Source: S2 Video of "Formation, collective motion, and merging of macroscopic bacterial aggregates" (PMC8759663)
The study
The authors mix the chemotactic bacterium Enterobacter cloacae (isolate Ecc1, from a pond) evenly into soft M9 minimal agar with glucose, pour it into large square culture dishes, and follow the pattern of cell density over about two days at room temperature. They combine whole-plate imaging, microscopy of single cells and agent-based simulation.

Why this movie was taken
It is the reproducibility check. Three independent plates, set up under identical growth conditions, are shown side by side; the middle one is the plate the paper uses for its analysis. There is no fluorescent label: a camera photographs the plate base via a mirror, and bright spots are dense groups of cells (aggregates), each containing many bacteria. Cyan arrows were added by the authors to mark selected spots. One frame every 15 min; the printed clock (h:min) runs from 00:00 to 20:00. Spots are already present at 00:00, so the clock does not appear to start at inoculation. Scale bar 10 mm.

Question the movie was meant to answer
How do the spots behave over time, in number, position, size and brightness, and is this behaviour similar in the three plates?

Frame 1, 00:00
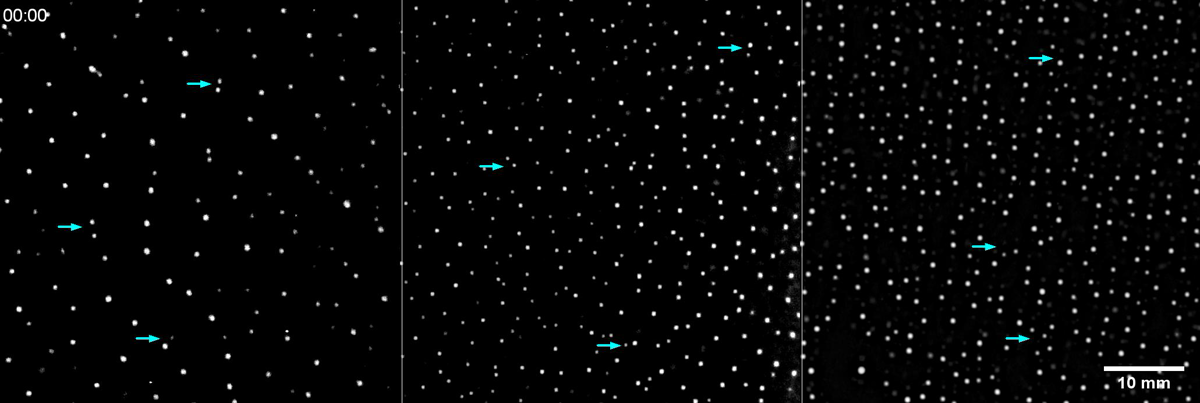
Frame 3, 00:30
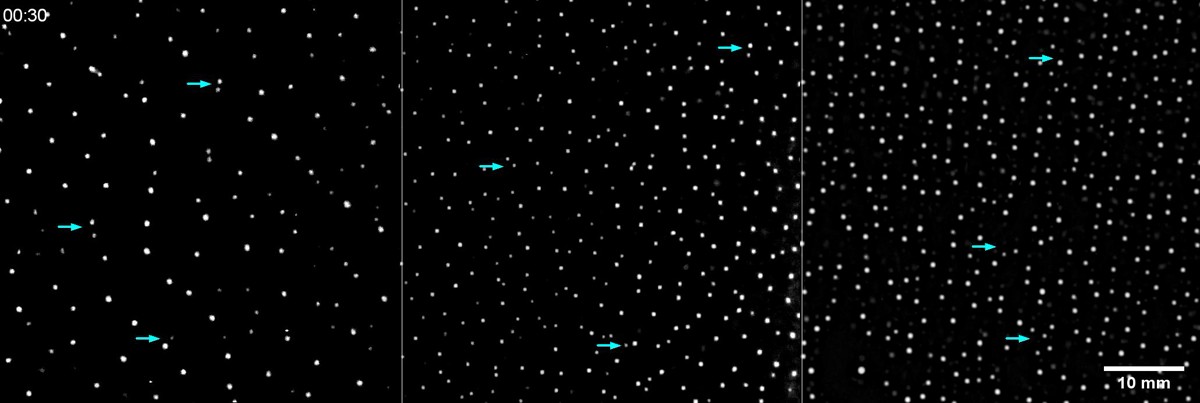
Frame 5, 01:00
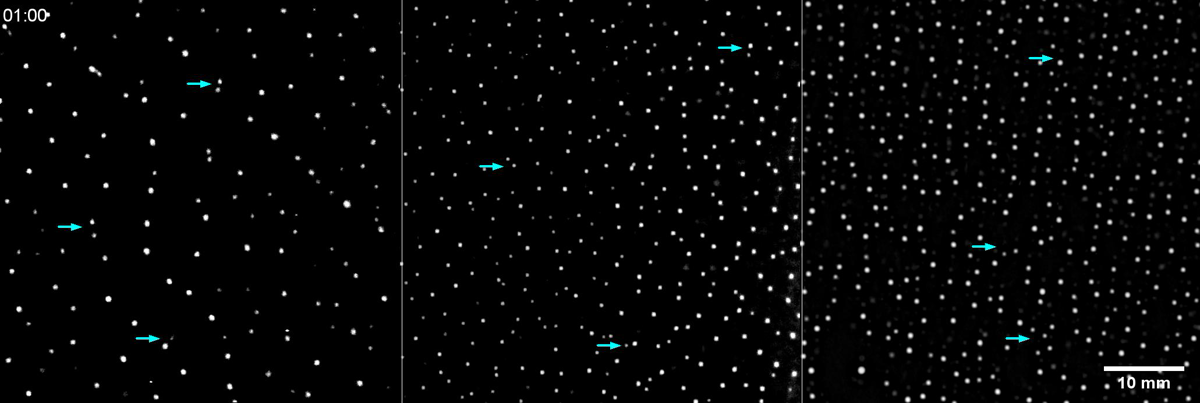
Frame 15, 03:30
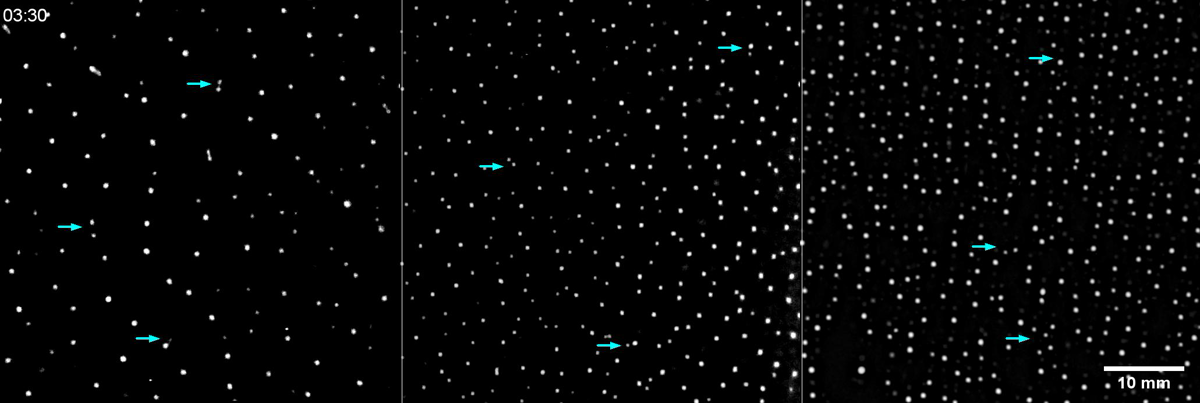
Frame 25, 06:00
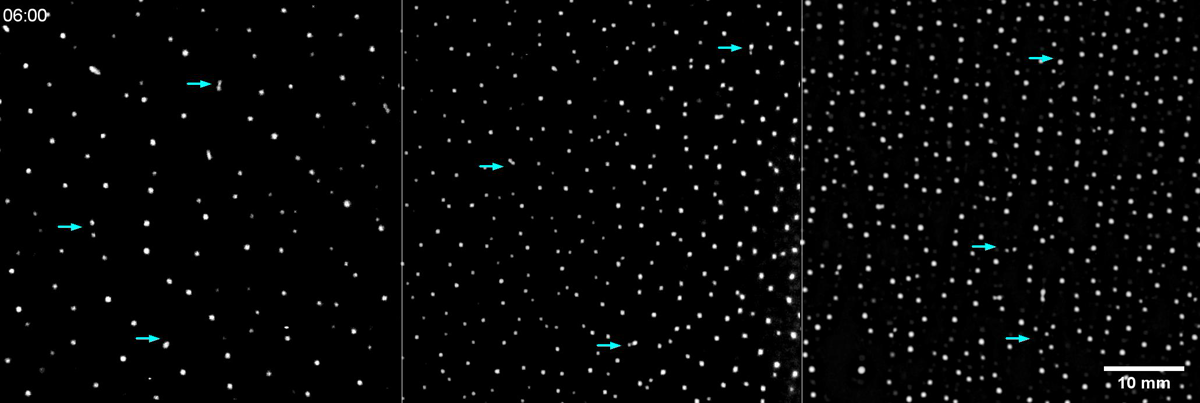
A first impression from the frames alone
The weaker aggregate does most of the moving and is stretched toward the stronger one. In the earlier analysis the weaker partner shifted further in 75 of 84 pairs, and several satellites visibly lengthen into tails before they vanish into the larger body. Stretching argues against two rigid clumps sliding together. An attractant field that grows with crowd size would explain the bias. A simpler reading also works: a crowd of few cells moves its centre more for the same number of exchanged cells. These predict different relations between displacement ratio and mass ratio.

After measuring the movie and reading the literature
Smaller bacterial clumps move only slightly more
When two bacterial clumps approach each other, the dimmer one covers only slightly more of the gap on average, far less than its size disadvantage would predict, and near contact both clumps lengthen towards each other.

When two clumps of Enterobacter merge in soft agar, does the small one travel to the large one? The first reader saw the weaker clump shift further in 75 of 84 pairs and lengthen into a tail. Some places look that way: the left plate's satellite ends as a spike on its neighbour, and the middle plate's satellite closes most of its gap.

Cause could not be tested: nothing chemical was measured, cell numbers are unknown, and the movie's brightness is contrast-stretched and partly saturated.

I tracked the clumps in three plates, fitted pairs jointly, removed drift and measured motion along the pair axis. With all frames, the weaker moved further in 59 of 85 mergers. Before overlap this fell to 36 of 59, not significant alone; over all closing pairs a modest excess survived, 83 of 134. The share did not follow the light ratio. Pairs with an unsaturated bright partner went the other way, 14 of 39. In the left named pair both moved equally until they touched. Synthetic pairs with a fixed centre of mass gave 81%, so a strong effect would have shown.

The whole-plate movie gave 503 of 914 and a size exponent of 0.25, where a fixed centre of mass needs 1. Its synthetic null gives 38-45%, so the small excess is real. The zoomed movie gave 20 of 35, not significant. A tempting rule in isolated pairs failed in both other movies.

The stretch is real but shared. Near contact the weaker clump is 8% longer along the pair axis and the stronger 13%; the zoomed movie gives 9% and 15%. Round synthetic pairs show at most 4% from display clipping.

In their simplest forms, size-dependent attractant and 'few cells move easily' predict the same displacement ratio, so that ratio cannot decide. A regression over all neighbours, which recovers planted exponents, finds that brighter neighbours attract somewhat more (0.43) and being dim does not increase response (+0.29). Plates 1 and 2 alone do not show the first effect, and 90% of motion is unexplained. This leans against the few-cell reading and no further.

The paper already asked this. It states that smaller spots 'do not necessarily move more than larger spots', plots it in S12 Fig, and shows a weak effect of partner area in S11 Fig. Its S9 Fig shows a bright clump travelling too. My counts agree: the strong asymmetry is not there, a small one is, and the finding is largely answered in the source.

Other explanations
1. Few-cell crowd: predicts own-light exponent near -1. A planted -1 reads back as -1.0 to -1.2; measured -0.13, -0.06 and +0.51 by plate. In favour: raw speed falls slightly with own light (rho -0.12; -0.33 in plate 1). 10% as main cause.

2. Attraction proportional to cell number with a fixed centre of mass (exponent 1): S1 gives 0.25 and S2 as a whole shows no dependence before overlap. In their simplest forms (inference) rivals 1 and 2 predict the same displacement ratio, so the proposed ratio plot cannot separate them. 5%.

3. Measurement bias: overlap accounts for part (69% with overlap, 61% without; unbiased synthetics 57% and 52%). The unsaturated subset (14/39) reverses the sign. About 20% that the S2 remainder is bias; the S1 excess argues against.

4. Crowding hides a strong rule seen in isolated pairs: in S2, third neighbour at least 1.2 gaps away, exponent 0.92 [0.40-1.74], n=27. Not repeated in S1 (92/179; 0.20 [-0.35 to 0.40]) nor S6 (2/6). Cut-off chosen after seeing data. 5%.

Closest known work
PMC8759663 (source, opened) is nearest: same clumps, same question, answer 'not necessarily'. It used average speed and area on one plate; I used signed, drift-corrected displacement and light in three plates. Left as new: only the size exponents and the shared lengthening, both small.
PMC4607978 (opened, passages): tumour-cell clusters attract through a diffusible factor, speed set by a fold-change gradient. Same class of mechanism; no pairwise displacement-against-mass test in the passages read.
PMC5056481 (abstract only): E. coli autoaggregation by chemotaxis to AI-2; no pairwise asymmetry in the abstract.
PMC10654071 (abstract only): Myxococcus, smaller aggregates likelier to disperse; loss, not displacement.

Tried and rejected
Classifying the weaker partner by start, mean or end light, by peak amplitude, or by which track survives: none reaches 89%; by surviving track, overlap-free, 33/59. Raw peaks without drift correction. Fixed-centre rule in isolated pairs: S2 only. Selective stretch of the weaker partner: rejected. Uneven pair directions as a cause of stretch: anisotropy only 0.06 in 130 pairs. A check gave no output and was rerun as a check. Not run: measurement of the S5 simulation, raw unsaturated images.

